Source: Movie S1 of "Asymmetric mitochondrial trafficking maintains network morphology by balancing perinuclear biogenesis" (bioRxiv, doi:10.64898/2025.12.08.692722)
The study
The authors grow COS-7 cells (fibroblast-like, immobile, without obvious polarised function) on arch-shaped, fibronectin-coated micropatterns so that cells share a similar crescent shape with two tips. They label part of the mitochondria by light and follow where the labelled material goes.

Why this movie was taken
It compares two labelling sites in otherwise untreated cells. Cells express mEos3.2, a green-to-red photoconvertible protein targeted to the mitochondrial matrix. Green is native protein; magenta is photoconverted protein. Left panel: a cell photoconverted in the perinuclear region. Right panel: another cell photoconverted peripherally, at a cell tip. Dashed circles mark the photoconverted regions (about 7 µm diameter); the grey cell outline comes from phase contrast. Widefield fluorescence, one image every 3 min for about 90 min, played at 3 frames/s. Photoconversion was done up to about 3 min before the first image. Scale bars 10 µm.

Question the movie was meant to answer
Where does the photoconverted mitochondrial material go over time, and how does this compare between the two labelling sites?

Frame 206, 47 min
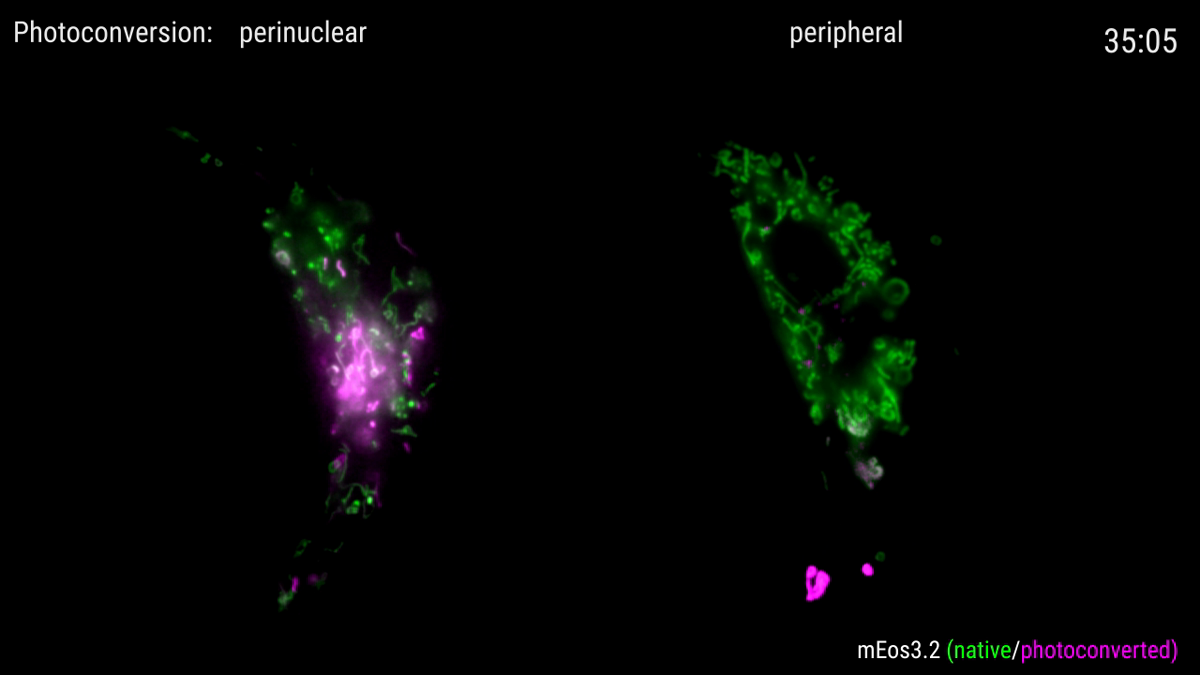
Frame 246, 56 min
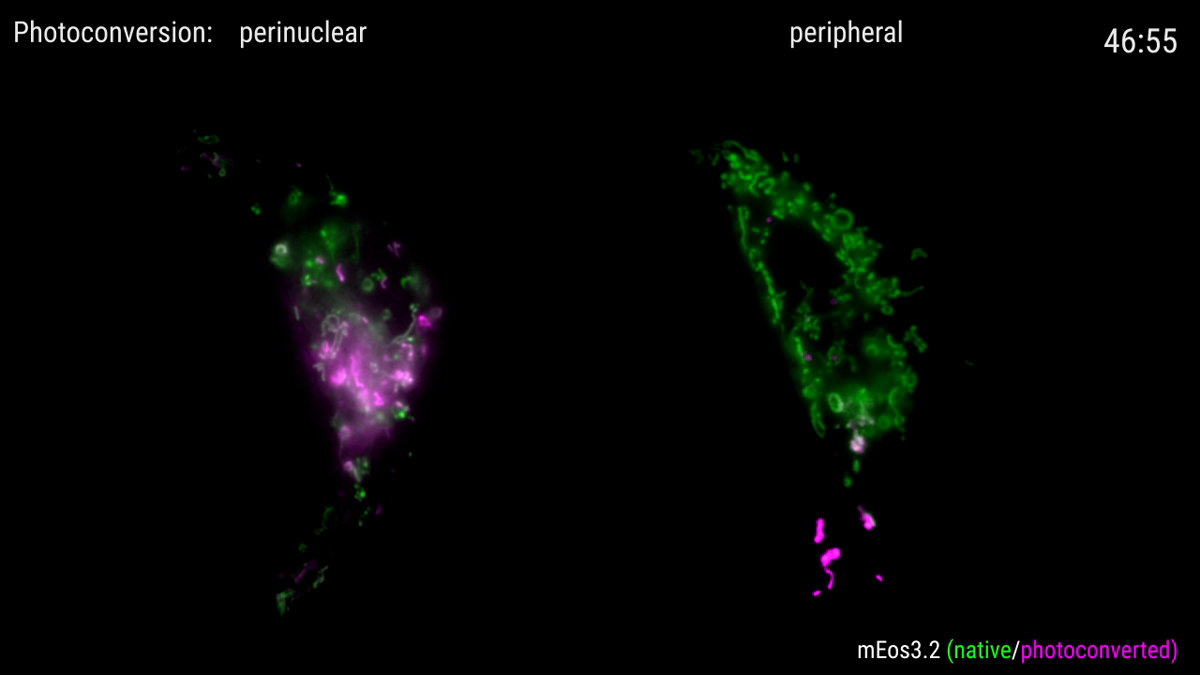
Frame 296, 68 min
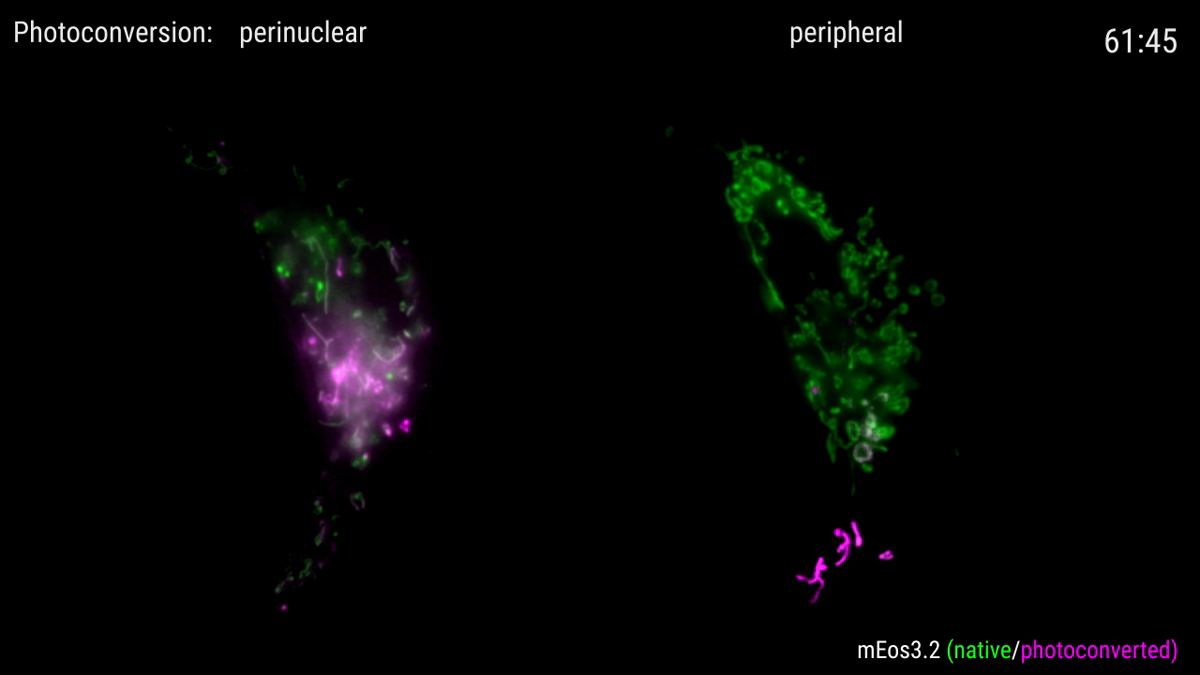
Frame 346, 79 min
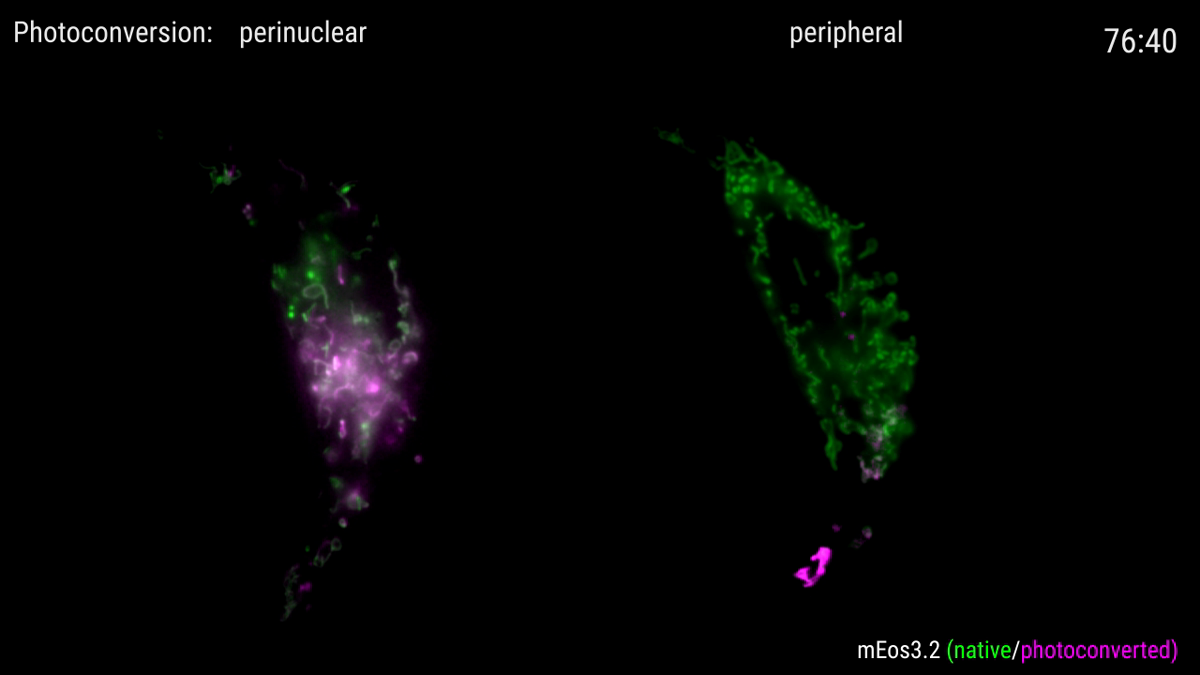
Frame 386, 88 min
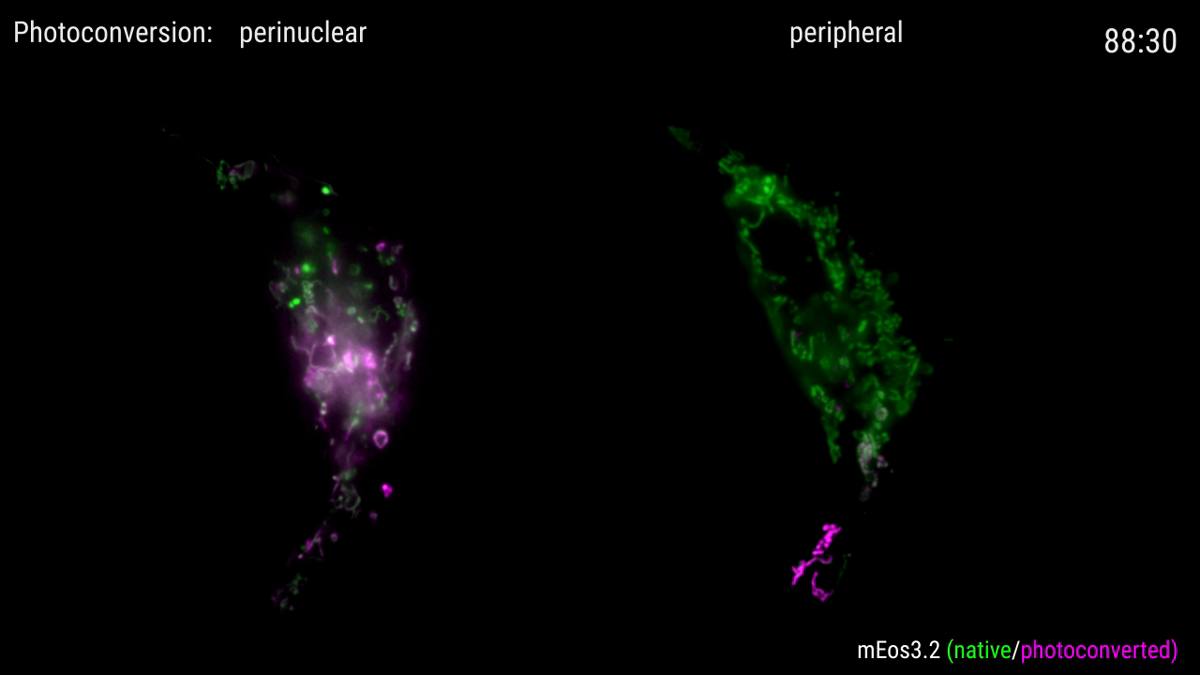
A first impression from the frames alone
One converted rod stays almost in place and visibly distinct for nearly an hour while its surroundings remodel. Seen: of the two short converted rods formed by about 29 min on the clock, one drops out of view by about 46-52 min. A rod in nearly the same position and orientation then recurs in every sampled image to about 85 min, and a fainter one is there at 88 min. It stays strongly converted although native mitochondria surround it and tubules elsewhere become mixed. Notes recorded its birth but not its persistence. Inference: it is probably one organelle that is both tethered and fusion-silent, perhaps held in a nuclear groove, on ER or actin, or on stable microtubules. If so, centre-derived mitochondria are not uniformly mobile, and long retention without mixing is not special to the tip. Identity across 3 min gaps is inferred from its constant place and shape.

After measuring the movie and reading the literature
One labelled mitochondrion stays parked for an hour
In one cultured cell, a labelled mitochondrion about 3 micrometres long stayed within about 1.7 micrometres of one spot in all 21 images over an hour and stayed strongly labelled, while much of the network around it rearranged.

The claim I keep is narrow: one rod in one cell, found at 21 of 21 images over about 60 min. The tests that would give a cause (seconds-interval imaging, z-stacks, nuclear, ER, cytoskeletal and potential labels, FRAP) are missing and cannot be run on this movie.

Seen. In the perinuclear-labelled cell, a magenta tubule about 7 um long moved from the converted cluster into the mostly native patch and was replaced by about 30 min by two short rods. That fits division, though the event fell between images. One rod then appears in every image to the end. Uncorrected for drift, its centre stays within about 1.7 um of its mean while it slowly rotates. The site was empty before the tubule came, so this is no fixed spot.

How unusual is it? Among red objects in this cell, 658 chains have a median of one time point; the rod has 21, the next 14. That linking favours constant colour, but the site is also occupied 21 of 21 times without that rule. Against uniqueness, a nearby native object formed a chain of 24, and native chains of 10 or more occur in both cells. Nor is its colour special: 1-8 other red objects outside the cluster are as strongly converted at each time.

Mixing. Its share was 0.70 at birth, about 0.8 midway and 0.65-0.69 at the end. These are display values, and the late fall could be some exchange or noise. The rod overlapped a neighbour in projection at about 5-6 of 21 times and was otherwise 0.6-1.5 um from the nearest segmented object. Depth is unknown, so 'fusion-silent' is neither shown nor excluded.

Stillness. The probable sister stayed about 24 min as a rod and then a blob, and native neighbours were long-lived, which suggests a slow region. But two of these neighbours do not move with the rod, so a shared scaffold is not supported. I favour passive stalling of a daughter (about 55%) over a tether (about 30%); both are untested. The nucleus is not labelled.

The text read does not mention it, but the rod is visible unmarked in Fig. S1B at 60 min and probably as a streak in Fig. 1D. The nearest opened paper, a review (PMC9626967), already covers anchored mitochondria and segregation after division. What is left is one hour-long converted example in COS-7. It is a caution that not every mitochondrion leaving this cluster kept moving, not evidence for a class. Movie S2 cannot test repetition.

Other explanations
1) Active tether (ER, actin, stable microtubules, nuclear groove): fits constant place; no label; about 30%. 2) Intrinsic fusion incompetence, e.g. a depolarised daughter: fits a stable share despite projected overlap at 5-6 of 21 times; no dye; 1-8 other objects equally unmixed; about 15%, compatible with any cause of stillness. 3) Different rods in turn at one spot: about 10%; not excluded at 3 min gaps. 4) Artefact (fixed spot, repeated frames, saturation): excluded for existence. Share values are limited by display scaling and colour compression; thin green structures show doubled edges. 5) Slow exchange: the fall from about 0.8 to 0.65-0.69 would fit some mixing, about 20%; fusion with an equally labelled partner would be invisible.

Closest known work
Nearest opened: PMC9626967 (review, passages): mitochondria made stationary by syntaphilin or actin/myosin anchoring, mainly axonal, and division marking low-potential organelles. Same: stationary and segregated mitochondria are known kinds. Left as new: only one hour-long converted example in a COS-7 cell. PMC3359327 (passages): unpaired fission events are not negligible in HeLa/MEF; no hour-long place or label retention in the passages read. PMC13079940 (passages): theory; says some units may remain isolated from the network. Not openable, so leads from memory only: PMC2234339 (Twig 2008, solitary daughters), PMC2782086 (Liu 2009, motility and fusion), PMC2944477, PMC6662610. The search was limited to ten queries in open papers.

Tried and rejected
Whole-cell drift correction by phase correlation: unreliable in a remodelling network, so raw coordinates are used. Shared rigid scaffold by step correlation: not supported for ring and native rod, partial for one blob; the local tracker can be captured by neighbours (the track begun at x390,y325 ended on the same object as the cluster track), so that pair is discarded. Unmixed colour as special: rejected. Stillness as unique among all mitochondria: rejected, a native chain is longer. Direct comparison of rod and cluster share: weak, since the rod value is background-subtracted and the cluster value is not. Movie S2 as a repeat: wrong channel and region.

